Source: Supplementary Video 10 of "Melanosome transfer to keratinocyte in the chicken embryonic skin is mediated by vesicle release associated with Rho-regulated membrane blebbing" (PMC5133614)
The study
The authors electroporate neural crest cells, the melanocyte precursors, in chicken embryos (Hypeco nera strain) at embryonic day 2 (E2), then film the labelled cells in pieces of skin kept in three dimensions, to study melanocyte behaviour and how melanosomes reach keratinocytes.

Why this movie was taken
Probably to test the role of Rho signalling. In that pair, doxycycline at E7 turns on membrane-tethered EGFP (gapEGFP) alone or with C3, a Rho inhibitor, and skin is filmed at E9. Green is gapEGFP, marking the plasma membrane of melanocytes; other skin cells are unlabelled. Single confocal panel, with no printed clock or scale bar. If it belongs to that pair, frames are 10 s apart for 190 s.

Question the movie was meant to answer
How do the surface and dendrites of these melanocytes behave over time under this condition?

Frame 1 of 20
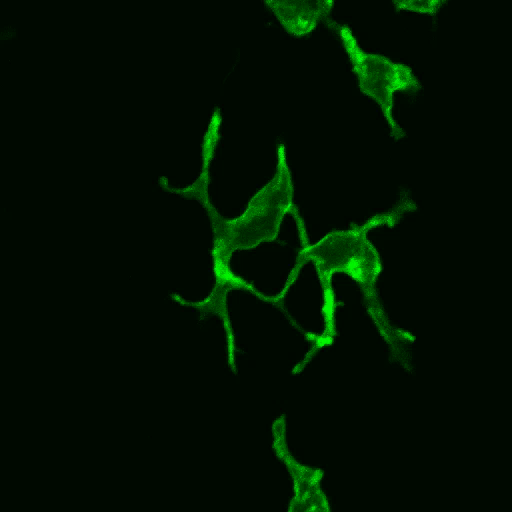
Melanocytes in this embryonic skin extend branched dendrites among keratinocytes, which are present but unlabelled and so fill the dark spaces. Dendrites bring pigment organelles, the melanosomes, close to their recipients; microtubules and actin carry the melanosomes outward, though gapEGFP reports only the membrane and neither is seen here. Related work from this study describes the melanocyte surface forming blebs, some of which pinch off as pigment-carrying vesicles. Blebs form when actomyosin pressure pushes membrane away from the cortex, and Rho, acting through ROCK, raises that contractility (PMC3989058). C3 disables Rho, so blebbing should fall while dendrites may persist. C3 is likely but not stated here: in the paper's sequence this movie directly follows a strongly blebbing one of equal length, probably the EGFP-only control.

At this moment the two central melanocytes are fully dendritic, with several processes each, forked branches and apparent contacts between their arms. Their cell bodies have smooth outlines, with no clear round blebs or detached vesicles; only short side spurs and a few thin filaments interrupt the surface. The brightest patches are probably folded or overlapping membrane, or internal membrane stores. The probable control cells already carry round blebs in their first frame, so this calm surface fits low contractility, although one frame could catch a pause.

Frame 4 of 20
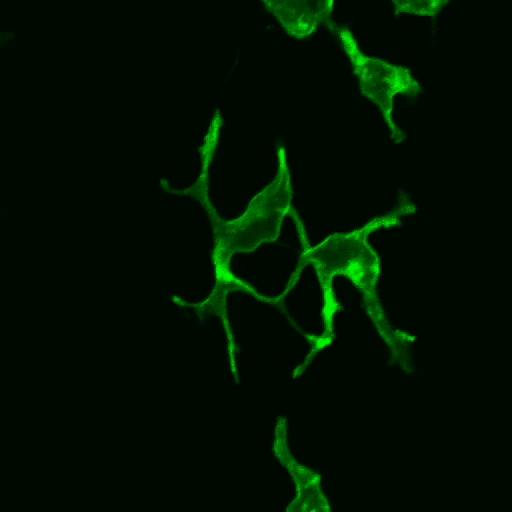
Over these three intervals, about 30 s if the assumed timing holds, the melanocytes keep their dendritic scaffold and remodel only its fine edges. The left central cell's lower dendrite lengthens slightly at its tip, mostly in the first interval, by more than the small downward drift shared by its neighbours, while a faint side filament on the same dendrite draws in to a stub. Tip growth at this scale is probably driven by local actin assembly, although the tip could also be sliding into the focal plane.

The right central cell reshapes its surface too: the thin spur on its descending dendrite becomes a shorter, broader point, and a small projection at the base of its upper dendrite merges into the outline. These angular, short-lived projections look more like filopodia or small ruffles than round, pressure-driven blebs.

One faint, rounded membrane profile appears just under the left cell's side arm in frame 4, too dim to call a bleb. No clear bleb swells from either body and no vesicle is seen to detach. In other cells bleb expansion stops after about 10 to 30 s (PMC4632591), so 10 s sampling should catch large ones; their absence adds modest support for low contractility.

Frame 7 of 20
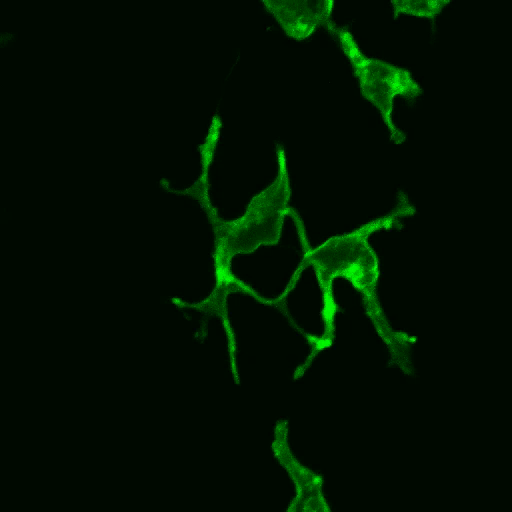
The melanocytes keep their branching pattern and contacts, while membrane turns over locally at the dendrites. Beneath the left central cell's lower side arm, a short, faint spur gives way to irregular membrane that reaches farther out over the last two intervals, probably as a thin actin-driven protrusion. Nearer the arm's tip, a small hollow profile lies just off the surface. It may be a loop of membrane or a small bleb cut by the focal plane; since nothing is seen to pinch off, it is not evidence of vesicle release.

That cell's long upper dendrite shortens slightly at its tip, by a little more than the general drift, and its edge becomes knobbier. The lower dendrite reaches its greatest length at frame 5 and starts to draw back. The right central cell grows a small, rounded bud under its upper dendrite, bleb-like in shape but faint, while the compact gapEGFP patch in its body spreads toward its right descending dendrite, probably as folded or internal membrane rearranges.

The cell bodies still form no clear round blebs, only a broad shoulder on the left cell. Protrusive activity thus continues with little blebbing, as Rho inhibition would predict.

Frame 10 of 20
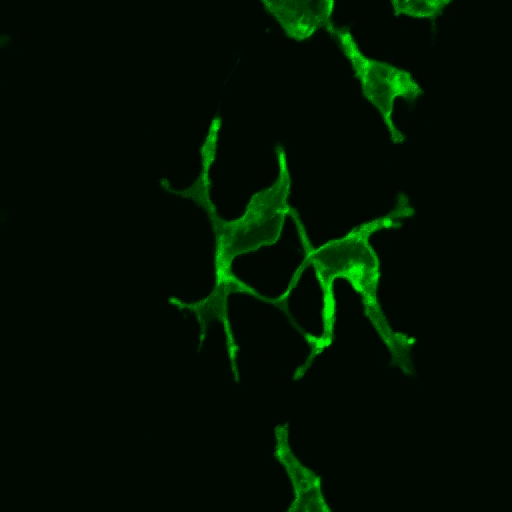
The left central melanocyte consolidates a new thin branch from its lower side arm. The faint, patchy membrane seen there earlier first condenses into a brighter spot, then appears joined to the arm's web-like base, and now forms a continuous tapered process. This supports the earlier reading of an attached protrusion rather than released vesicles. Actin probably drives it, although the process may also have settled into the focal plane.

The same cell's lower dendrite develops a small bead partway along, over the last two intervals, close to where a side filament withdrew earlier, while its tip stays nearly put. This could be a membrane fold, a swelling around cargo or a very small bleb; gapEGFP cannot distinguish them. The right cell's gapEGFP patch now extends into the neck of its right descending dendrite, the remaining point on its other descending dendrite recedes, and the notched underside of the left cell body smooths out.

The main arms and contacts persist, with no clear round bleb on either body. The small bud under the right cell's upper dendrite stays attached and does not swell. Branch remodelling without strong blebbing still fits Rho inhibition.

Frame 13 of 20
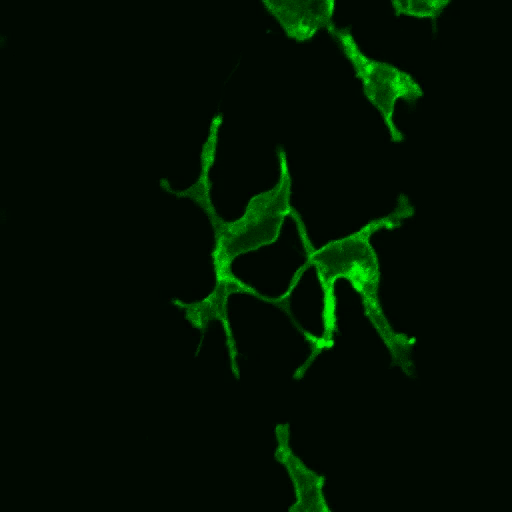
The left central melanocyte now turns the root of its new branch into a broad, lobed membrane sheet, showing that this side arm is its most active protrusive site. The web fills out from frame 11 onward and becomes brighter and thicker by frame 13, absorbing the hollow profile beside the arm, while the branch beyond thins to a faint thread and the arm's own tip draws back slightly. The cell is probably redirecting membrane and actin from the thin process into a ruffle or small lamella; Rac-driven actin assembly could do this without Rho. The thread may also be leaving the focal plane.

The bead on the lower dendrite flattens as a faint side filament extends from nearly the same place in frames 12 and 13. This favours a protrusive site over shedding, and no vesicle is seen to detach. The dendrite's tip draws back slightly.

In the neighbouring melanocyte below, the dendrite neck forms a small rounded bulge, fullest in frames 11 to 12, the most bleb-like shape so far. Its rise within 20 to 30 s suits a bleb, but it stays small, and both central bodies remain free of large blebs. Low contractility still fits, with weak local blebbing possible.

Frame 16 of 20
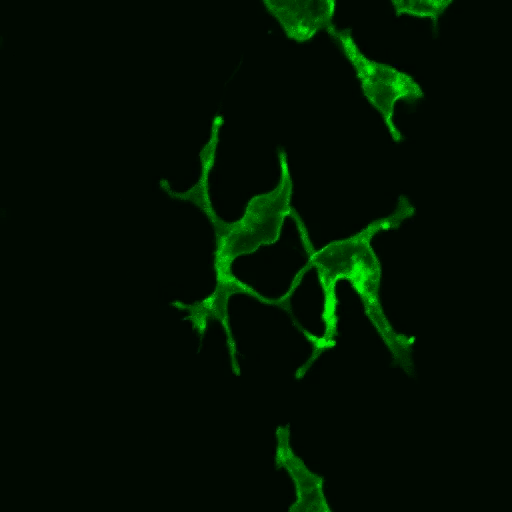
The left central melanocyte breaks up the edge of its side-arm sheet into short, pointed fingers, while the sheet's inner part stays broad. The lobed margin becomes ragged by frame 14 and clearly spiky by frames 15 to 16, and the thread beyond it grows shorter and fainter. This suggests the sheet is ruffling unevenly, leaving small actin-supported spikes, rather than inflating under pressure. The thread may instead be moving out of focus.

The same cell's long upper dendrite narrows behind its tip, leaving a swelling farther down that could be redistributed membrane or cargo. Its lower dendrite keeps the faint side filament while its tip shortens a little more. The underside of its body becomes stepped again from frame 14, so the earlier smoothing was temporary, and the cell surface still flexes gently.

In the melanocyte below, the rounded neck bulge flattens by frames 14 to 15, and a faint, ragged flap hangs from the same site by frame 16. No vesicle is seen leaving. Rise and withdrawal within roughly a minute suit a small bleb that retracted, although a membrane fold remains possible. Fine remodelling without large blebs still fits Rho inhibition.

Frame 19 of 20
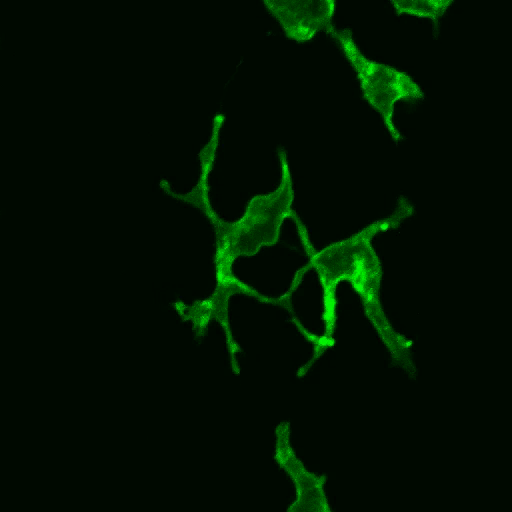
The left central melanocyte blunts the spiky margin of its side-arm sheet without shedding visible membrane. Some fingers shorten and gather into a compact, folded patch by frames 18 to 19, though the patch stays broad, the arm's tip rounds into a knob, and the thread beyond draws in and fades. Actin spikes are probably disassembling while their membrane folds back, though the thread may have left focus. The knob stays attached, so it is no clear vesicle.

On the same cell's lower dendrite, a swelling emerges from frame 17 and becomes an angular bump by frame 19, at the base of the faint side filament. Membrane is probably filling into that protrusion, so a budding spur is likelier than a round bleb. The underside of its body also grows more scalloped, so the cortex still deforms without ballooning.

In the melanocyte below, the faint flap at the dendrite neck recedes and the opposite shoulder puts out a pointed flap from frame 17, angular rather than bleb-like. The thin link below the central cells' junction becomes more continuous, by thickening or by settling into focus. The main arms hold, and low contractility still fits.

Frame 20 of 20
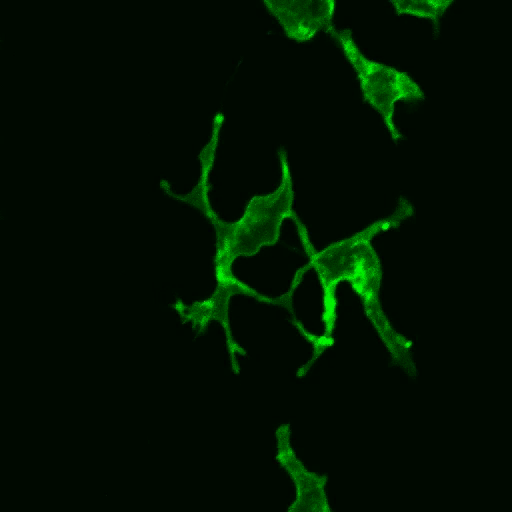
The left central melanocyte turns a faint side filament on its lower dendrite into a new side branch. The angular bump of the previous frame extends within one interval, about 10 s if the assumed timing holds, into a short, tapered spur that forks the dendrite near its tip and lies along the thin filament present there since frame 12. This favours a thickening protrusion over a cargo bulge or bleb. Local actin assembly probably drives it, since pressure would more likely round the membrane outward.

The same cell's side-arm patch spreads again into separate pointed fingers along its lower margin, so ruffling continues at this site. A tiny nub also appears near the fork of its upper dendrite, too small to interpret.

The main arms and contacts otherwise hold. Across the movie, these melanocytes keep a stable dendritic scaffold while fine protrusions form, ruffle and retract, with only small bleb-like bulges and no clear vesicle release. In the paper's probable EGFP-only control, cells swell round blebs repeatedly over the same number of frames. The contrast supports Rho inhibition by C3, although this movie's condition is inferred and the two movies show different cells.

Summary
Embryonic melanocytes extend branched dendrites among unlabelled keratinocytes, the cells that receive their melanosomes. gapEGFP shows their membrane, but not the pigment, actin or Rho activity. If the assumed 10 s interval holds, the main arms and apparent contacts between the two central cells persist for 190 s while their fine edges remodel.

The left central cell is the most active. A short, faint spur below its side arm extends as irregular membrane by 60 s (frame 7), forms a continuous thin branch by 90 s (frame 10), then a broad sheet by 120 s (frame 13). The sheet's edge becomes spiky by 150 s (frame 16), partly blunts by 180 s (frame 19) and spreads into fingers again at 190 s (frame 20). Its lower dendrite lengthens until frame 5, then slowly shortens; a side filament there from frame 12 thickens into a forking spur by frame 20. Local actin assembly probably drives this, although focus shifts may contribute. Cell bodies flex gently, without large blebs. A neighbour's small rounded bulge rises and flattens, and no vesicle is clearly seen to detach.

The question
These melanocytes keep stable dendrites while small branches, sheets and spikes form and retract, without strong blebbing. The movie answers the descriptive question clearly for this short period: frames 1 to 20 show the lasting scaffold, frames 7 to 20 the side-arm remodelling, and frames 12 to 20 the filament that becomes a spur. For Rho, the answer rests on comparison. The companion movie that precedes this one in the paper's sequence, probably the EGFP-only control, shows repeated round blebs, and its cell outlines change about 2.7 times as much per frame, for their length, as these. C3 is therefore likely here, though inferred. The cells differ between the movies, and the control fades as it is filmed. Weak blebbing may survive: a neck bulge (frames 10 to 15), a bud under the right cell's upper dendrite from frame 5, and a hollow profile by the side arm (frames 4 to 11) are all bleb-like but small. Blebs and vesicles outside this focal plane remain possible.

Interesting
1. One side arm changes from branch to sheet to spikes (frames 10 to 20), while most other arms change little. It may be a local Rac or Cdc42 hotspot. The remodelling is fairly certain, its cause speculative. Activity sensors, an actin reporter and fast z-stacks would test this.

2. A very thin filament lies beyond the left cell's upper dendrite from frame 1 to frame 20, and a faint strand joins it to the dendrite tip from about frame 4, as the tip draws back slightly. It is probably a retraction fibre or long filopodium of this cell. Its presence is fairly certain and its attachment likely, but its far end is unknown. Higher-resolution z-stacks with labelled keratinocytes would show where it ends.

3. The compact gapEGFP patch in the right cell's body stretches into the neck of its right descending dendrite by frames 9 to 12, then also upward into the body from about frame 16. Golgi or endosomal membrane may be spreading along the cell. Confidence is moderate in the change and low in its identity. Golgi, Rab11 and melanosome markers, with microtubule disruption, would test this.

